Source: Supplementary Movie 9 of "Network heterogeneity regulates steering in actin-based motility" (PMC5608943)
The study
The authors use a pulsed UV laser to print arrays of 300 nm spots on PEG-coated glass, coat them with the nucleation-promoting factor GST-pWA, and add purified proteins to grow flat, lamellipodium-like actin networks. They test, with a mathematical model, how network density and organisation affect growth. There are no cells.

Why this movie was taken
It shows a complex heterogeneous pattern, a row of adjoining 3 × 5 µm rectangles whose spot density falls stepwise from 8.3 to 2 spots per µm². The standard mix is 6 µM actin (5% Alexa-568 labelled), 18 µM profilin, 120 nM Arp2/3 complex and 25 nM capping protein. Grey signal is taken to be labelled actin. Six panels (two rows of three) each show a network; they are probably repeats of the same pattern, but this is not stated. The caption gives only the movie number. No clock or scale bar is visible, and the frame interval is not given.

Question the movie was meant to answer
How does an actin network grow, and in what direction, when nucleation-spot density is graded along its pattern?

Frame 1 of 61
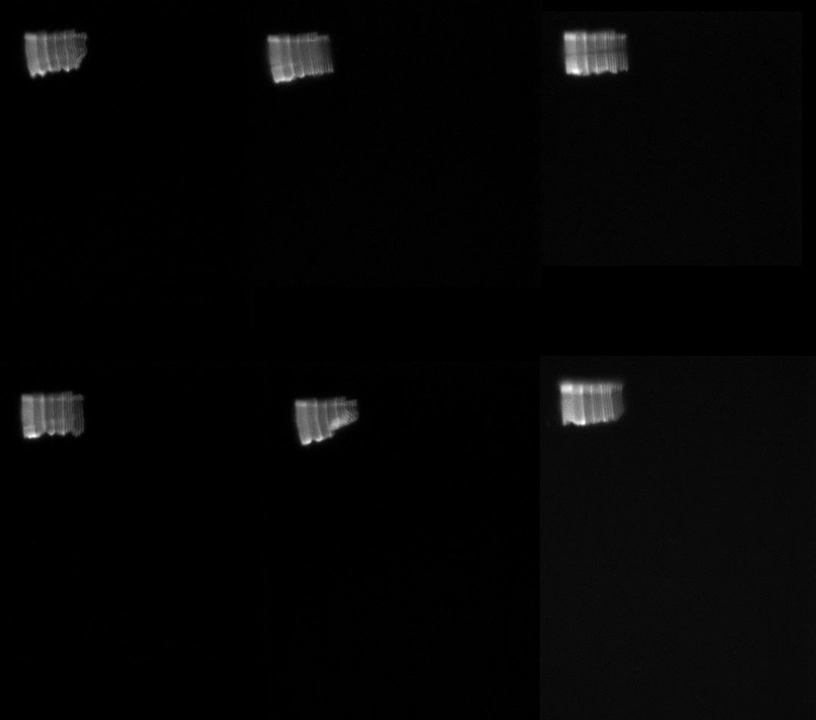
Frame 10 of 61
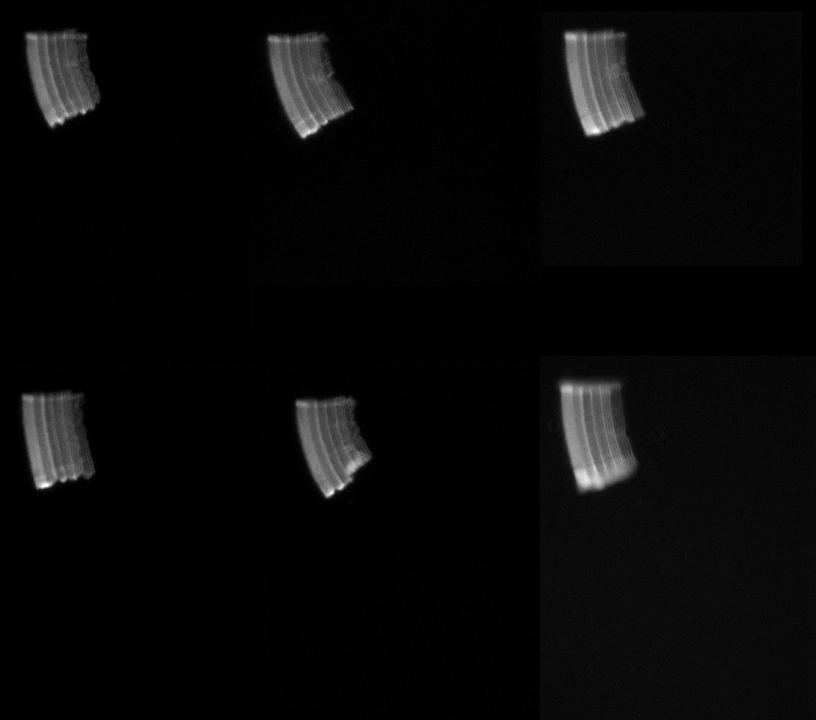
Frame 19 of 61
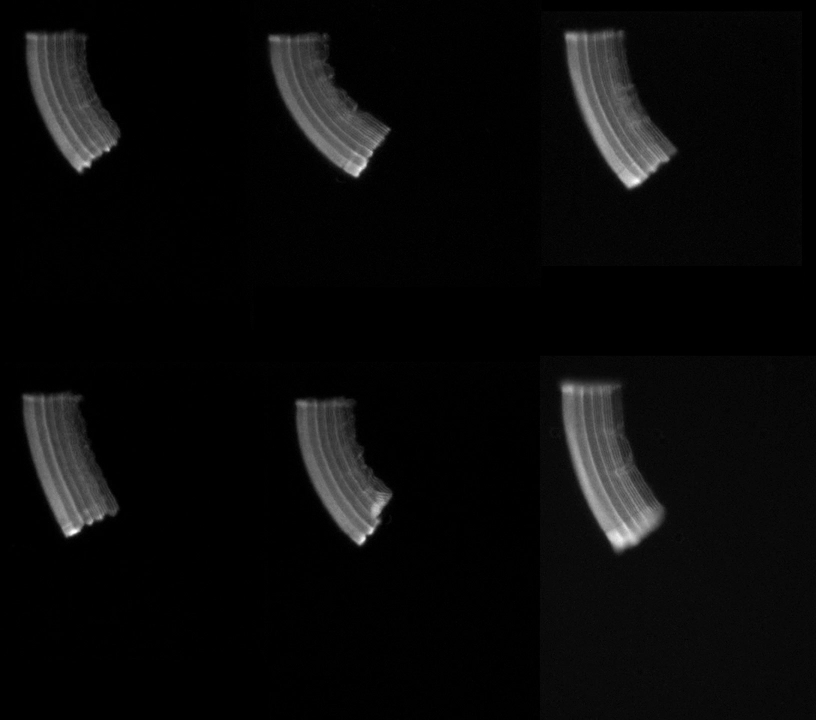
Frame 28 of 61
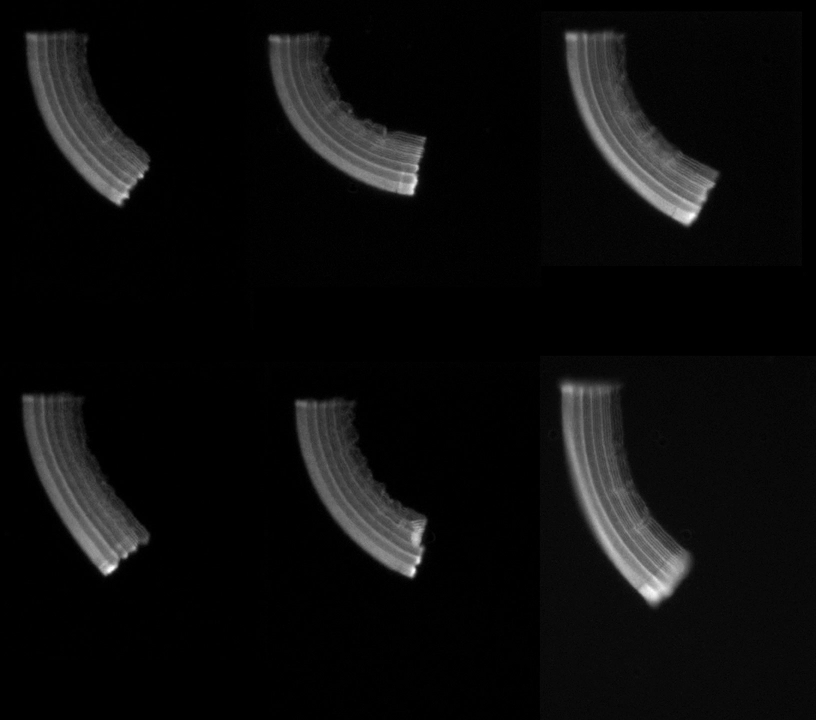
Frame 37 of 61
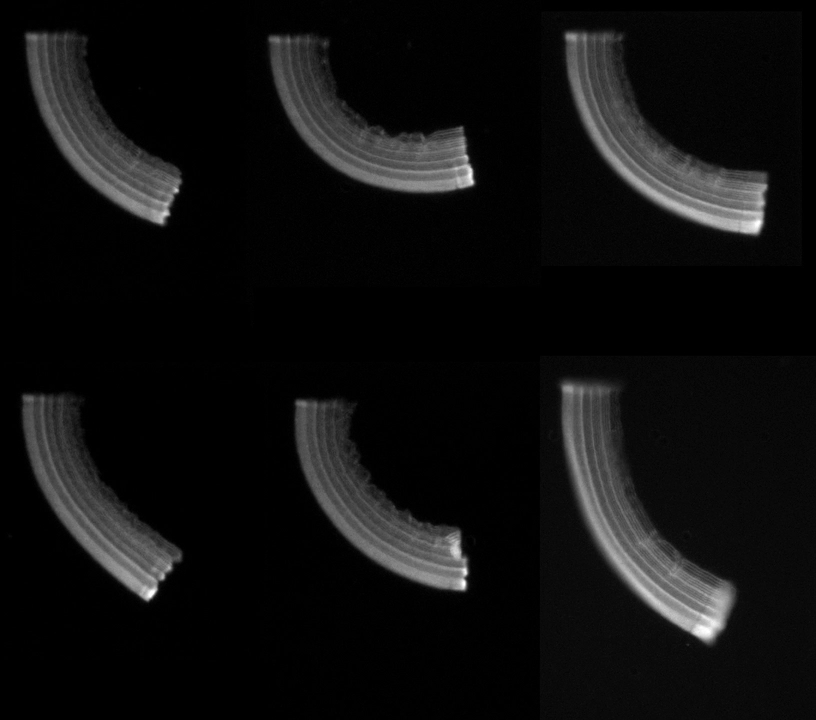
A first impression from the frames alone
New network thins well before elongation slows, and sparse strips thin most. Frames show newly made actin losing signal early, most on the sparse side, while outer edges keep nearly constant length gain to about frame 37. Old actin keeps its signal, which argues against simple bleaching of the sheet. Background and related work link denser patterns to faster growth, so a falling density without falling speed suggests that speed depends on spot geometry or relative density more than on absolute filament density, or is saturated. Inference: Arp2/3 complex or activator may be depleted locally, which would also sharpen the density contrast over time and could reinforce steering.

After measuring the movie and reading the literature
Growing actin sheets thin before dense edge slows
In all six of these artificial actin sheets, newly added actin gets steadily fainter, most where activator spots are sparse, while the dense edge keeps lengthening at close to its starting speed; the cause is untested, and eight separately grown uniform sheets in the paper's other movies do not behave this way.

What is missing comes first. The movie has no clock, its signal is not calibrated, and neither Arp2/3 complex nor activator is labelled. Speed therefore assumes equal intervals, and no cause can be tested.

An actin sheet growing from a pattern records its history: new actin is added at the pattern and older actin is pushed away. Brightness just beyond the pattern reports how much actin is being laid down.

The observation holds. In 6 of 6 networks new actin grows fainter, most on the sparse side. Without correction, density in frames 28-37 is 0.72-0.76 of its early value on the dense strip and 0.50-0.61 on the sparse strip. Old actin brightens rather than fades, in steps largely shared between panels. If that is drift in illumination, the true fall is larger: 0.63-0.67 and 0.44-0.53. Frame 37 alone shows the same gradient. Bleaching is excluded as the cause; focus or thickness near the pattern is not, and two panels show a local effect of that kind. Dense-side speed stays at 0.84-1.01. Sparse strips do slow, to 0.77-0.89, which the first reader left out.

Other movies speak against a general rule. In 8 of 8 separate bars growth falls as much as or more than density. Sparse networks thin most in 2 of 4 comparisons. The clearest matches are in the joined patterns of Movie 8: early in its left dense half density falls ahead of growth, and in its right network the sparse half thins most. The same lab later reported that density along cofilin-free networks changed only slightly.

The interpretation is partly supported. Density and speed do come apart here. But the paper already shows that, at fixed geometry, fewer filaments consume less actin and grow faster (Fig. 4c), and its formula lets falling density offset the widening depletion zone. No saturation or new geometric rule is needed; this is inference. Local Arp2/3 depletion is possible, since the authors' supply estimate is tight, but the densest network in Movie 6 does not thin. Contrast grows in 6 of 6 networks, yet curvature rises in only 4 of 6, so reinforced steering is not shown.

The paper prints images with the gradient visible (Figs 4a, 6b, 6c, 6f), but I found no description of it, and its steering model fixes density. What is left is modest: a growing density contrast in joined spot patterns, worth a calibrated two-colour test.

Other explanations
1. Illumination, exposure or display drift as the whole cause: under 5%. Drift seems present but brightens material; frame 37 alone shows the gradient, and a common gain cannot change contrast.

2. Bleaching: under 5%. Old actin is the brighter.

3. Focus, sheet thickness or lift-off near the pattern: about 20%. Widefield x20 NA 0.75, 4.5 um chamber; the same lab describes networks lifting off, hitting the top and bending; fresh dense actin in TR and BR brightens locally. Against: the fall is smooth at a fixed place and differs by strip within a panel. Not tested; needs z-stacks.

4. Local Arp2/3 depletion (the first reader's inference): about 15%. For: the authors' estimate has diffusive Arp2/3 supply about equal to need. Against: the densest network in Movie 6, the largest consumer, does not thin (1.08, display saturated); adjoining 5 um strips should share one depleted zone, yet sparse loses more; the paper judges this depletion not significant.

5. Mechanical coupling or edge fraying causes the extra sparse loss: about 20%. For: the sparse half joined to a dense-spot half in Movie 8 falls to 0.45, the separate low-spot bar in Movie 7 stays at 1.02. Against: the wrinkled inner edge looks compressed, and the mid strip also thins to 0.61-0.65.

6. Unequal frame intervals hide slowing: cannot be excluded. It would weaken the speed half of the claim, not the thinning.

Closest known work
Nearest: PMC6417862 (same lab, eLife 2019; passages opened). Same patterned system. It says cofilin-free networks 'elongated steadily' and 'actin density along the networks changed only slightly', that growth depends on leading-edge density and architecture, and that densities are not constant along heterogeneous sub-networks. The second statement goes against a general run-down. It also has a sparser half hit harder by shared depletion, but of ADF/cofilin, during disassembly.

PMC5608943 (source, opened): density-speed relation, 2D slowing, steering, with density held fixed in the model.

PMC7148320 (passages opened): dense formin networks on beads deplete monomers and cofilin locally; no strips or steering.

PMC8429771 (passages opened): capping protein and NPF-driven nucleation, monomer gating discussed; no decline in time.

Left as new: in 6 of 6 graded-spot networks, density falls ahead of speed and the imprinted contrast grows.

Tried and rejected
Total panel intensity increments as mass flux: rejected, dominated by shared gain steps. Fixed-column sparse band (0.17-0.38 by frame 61): replaced by edge-following coordinates because the sparse edge recedes; BM sparse frame 1 sits in a bright clump. Steering reinforced by contrast: narrowed after; the first windows I used gave 6 of 6, but wider windows give 4 of 6. My first reading of Movie 6 as reversed was wrong: its low-NPF bar thins most (0.81, 0.92, 1.08). Gain correction comes from four panels and was applied to all six. Movies 6-8 are false-coloured; values come from an approximate inverse of the Fire table (median colour error 6-9 units), the Movie 6 high-NPF bar is saturated, and growth there is area gain pooled over both halves.

